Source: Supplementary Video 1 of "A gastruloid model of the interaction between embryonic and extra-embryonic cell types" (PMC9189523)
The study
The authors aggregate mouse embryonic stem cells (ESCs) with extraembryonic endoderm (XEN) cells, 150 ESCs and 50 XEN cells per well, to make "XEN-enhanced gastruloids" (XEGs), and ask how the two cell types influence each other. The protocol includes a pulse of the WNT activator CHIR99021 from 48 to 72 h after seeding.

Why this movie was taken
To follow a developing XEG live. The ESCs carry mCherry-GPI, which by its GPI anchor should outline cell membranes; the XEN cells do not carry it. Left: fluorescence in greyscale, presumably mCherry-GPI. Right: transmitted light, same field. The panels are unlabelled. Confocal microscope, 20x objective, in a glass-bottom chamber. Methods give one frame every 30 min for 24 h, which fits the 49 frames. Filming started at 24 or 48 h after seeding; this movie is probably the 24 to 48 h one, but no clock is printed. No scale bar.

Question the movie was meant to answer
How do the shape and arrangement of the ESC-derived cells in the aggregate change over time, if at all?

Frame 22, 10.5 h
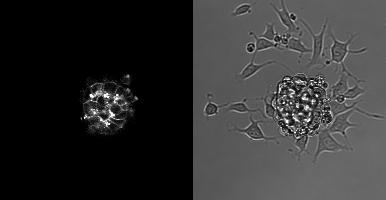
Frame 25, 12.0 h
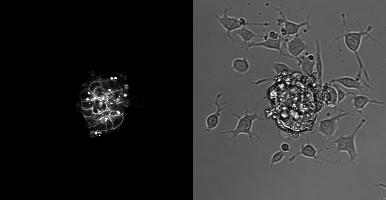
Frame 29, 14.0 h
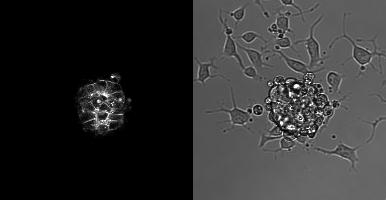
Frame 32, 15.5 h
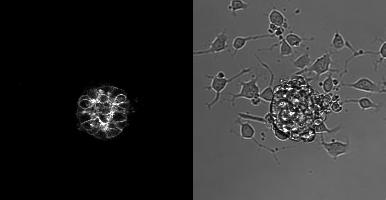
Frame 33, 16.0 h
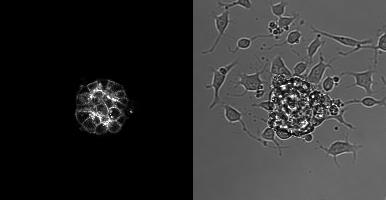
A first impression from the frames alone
ESCs change from a disordered mesh to a radial, rosette-like layer without a visible lumen and before the probable CHIR pulse. Seen: ESC outlines form an irregular mesh at 0 h. Inward-running membranes appear from about 8 h, local fans at 12 to 14 h, and tall wedge-shaped cells line most of the rim at 22.5 to 24 h. By my notes, the interior-to-rim mCherry ratio rises from about 1.3 to about 2.6. Known: embryonic epiblast cells form rosettes of wedge-shaped cells in response to basement membrane (PMC3991392). Inference: the ESCs run a similar polarisation programme, probably before WNT activation. The several foci and cell-filled core suggest that epithelial order can spread through the mass before any cavity opens. Focal drift, an unproven stage and the lack of an ESC-only control limit this.

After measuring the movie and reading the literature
Stem cells form rosettes beside yolk-sac-type partner cells
In the last hour of this day-long movie of a single aggregate, mouse embryonic stem cells grown with extraembryonic endoderm cells line up like wedges pointing inwards, a rosette step that the authors themselves report from this same video.

What cannot be tested comes first: the files hold no z-stack, apical marker, early laminin stain or stem-cell-only membrane movie, so cause and mechanism are untested here and everything measured concerns one aggregate in one plane.

Mouse embryonic stem cells, membrane-labelled, were mixed with unlabelled extraembryonic endoderm (XEN) cells. The first reader saw a disordered mesh become a radial, rosette-like layer without a cavity, gradually from 8 h, and proposed the epiblast's polarisation programme acting before the WNT pulse.

The end point is real. In frames 47-49 (23-24 h) tall wedge-shaped cells line most of the rim, with side walls converging on bright inner zones and no dark lumen. A radial-alignment score is 0.30-0.39 in these 3 of 3 frames, while 0 of the 45 frames 1-45 exceeds 0.23 and none of 200 random meshes exceeds 0.21. Eight or nine of 12 rim sectors are radial, against 1-7 in frames 1-45. Frame 46 is borderline at 0.16. Saturation, bleaching and repeated frames do not explain the change.

The course is not confirmed. Local fans are visible at about 8 and 13-14 h, but frames 1-45 show no trend (p=0.66), and the score is lowest at 18-19.5 h, when a honeycomb suggests an off-centre cut. The interior-to-rim ratio goes 1.85, 2.64, 1.78, 1.84, 2.79, so it does not rise steadily and is no measure of apical accumulation. Two other orientation measures showed nothing, but also missed the visible rosette. Whether onset is abrupt or revealed by a changed section is open.

Repetition is weak. Video 2 looks radial by eye in early frames, yet scores above 0.2 in only 1 of 28 frames. Videos 3, 4, 6 and 7 lack a membrane label.

The best explanation is a rosette-forming epithelial transition; XEN basement membrane is a plausible cue taken from the paper and literature. The authors report it, citing this video: rosette-like shapes around 48 h resembling Matrigel-embedded stem cells, then columnar epithelium, then lumina opening at different places. They also find similar epithelia without CHIR. All six main figures were viewed; Supplemental Figure 1 was unavailable. The sequence is known in embryos and Matrigel (PMC3991392) and in matrix-free endoderm/epiblast aggregates (PMC9534490).

The finding is the source paper's own result. Nothing firm is left as new.

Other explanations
1) Optical-section effect: order existed earlier and a change of plane or orientation revealed it. For: the honeycomb pattern and low scores at 18-19.5 h suit an off-centre cut; successive frames match only moderately. Against: sectional area changes little (about 2500-2720 px in frames 32-43, 2680-2991 px in 46-49), and 0 of the first 16 frames scores radial. Likelihood that it explains the abruptness: about 45%; the whole change: about 15%. Not excluded without z-stacks.
2) Passive rounding or packing during growth (mask 2045 to 2782 px). Packing alone should not lengthen rim cells inward (inference): about 5%.
3) Core mCherry as apical accumulation: not supported; the ratio is high at 5.5 h without radial order.
4) Glass attachment: unlabelled spread cells (presumably XEN) leave the aggregate in this chamber. It could change timing; but epithelia also form in standard culture by 96 h. About 5% as sole cause.
5) CHIR-triggered: unlikely; the authors date rosettes to around 48 h and find similar epithelia without CHIR. No clock in the movie proves its stage.

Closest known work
Nearest: PMC9189523 (source, opened): same video, same conclusion; no per-frame measurement in the passages read.
PMC3991392 (opened): epiblast cells become wedge-shaped rosettes before the lumen; ESCs in Matrigel become wedge-shaped at 24-36 h, single lumen at 36-48 h, with aPKC/Par6 and beta1-integrin evidence. Same sequence; differs in added matrix and small clumps.
PMC9534490 (opened): PrE-like/Epi-like aggregates in plain N2B27 without hydrogel form a rosette, then a cavity, with laminin from PrE-like cells. Differs in induced PrE-like rather than added XEN cells.
PMC13046470 (opened): epiblast cells in embryos progressively orient perpendicular to the laminin-rich VE boundary, quantified in 3D.
PMC8677818 (abstract opening only): rosette-to-lumen embryoids.
Left as new: only a per-frame measure for one aggregate, suggesting late rather than steady onset, which the single plane cannot establish.

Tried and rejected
Hessian ridge score: near 0 throughout, including visibly radial frames 47-49; discarded. Cross-depth wall correlation: 0.91 on a synthetic radial disc but failed on frames 47-49; its null result does not count. Interior-to-rim ratio: rejected as a polarisation marker. Outside-aggregate texture rose from 6,655 to 21,766 px, but the threshold includes halos, so it is qualitative only. Video 2 score: did not confirm the visual impression. First-draft claim that frames 46-49 all lie outside the earlier range: withdrawn for frame 46.

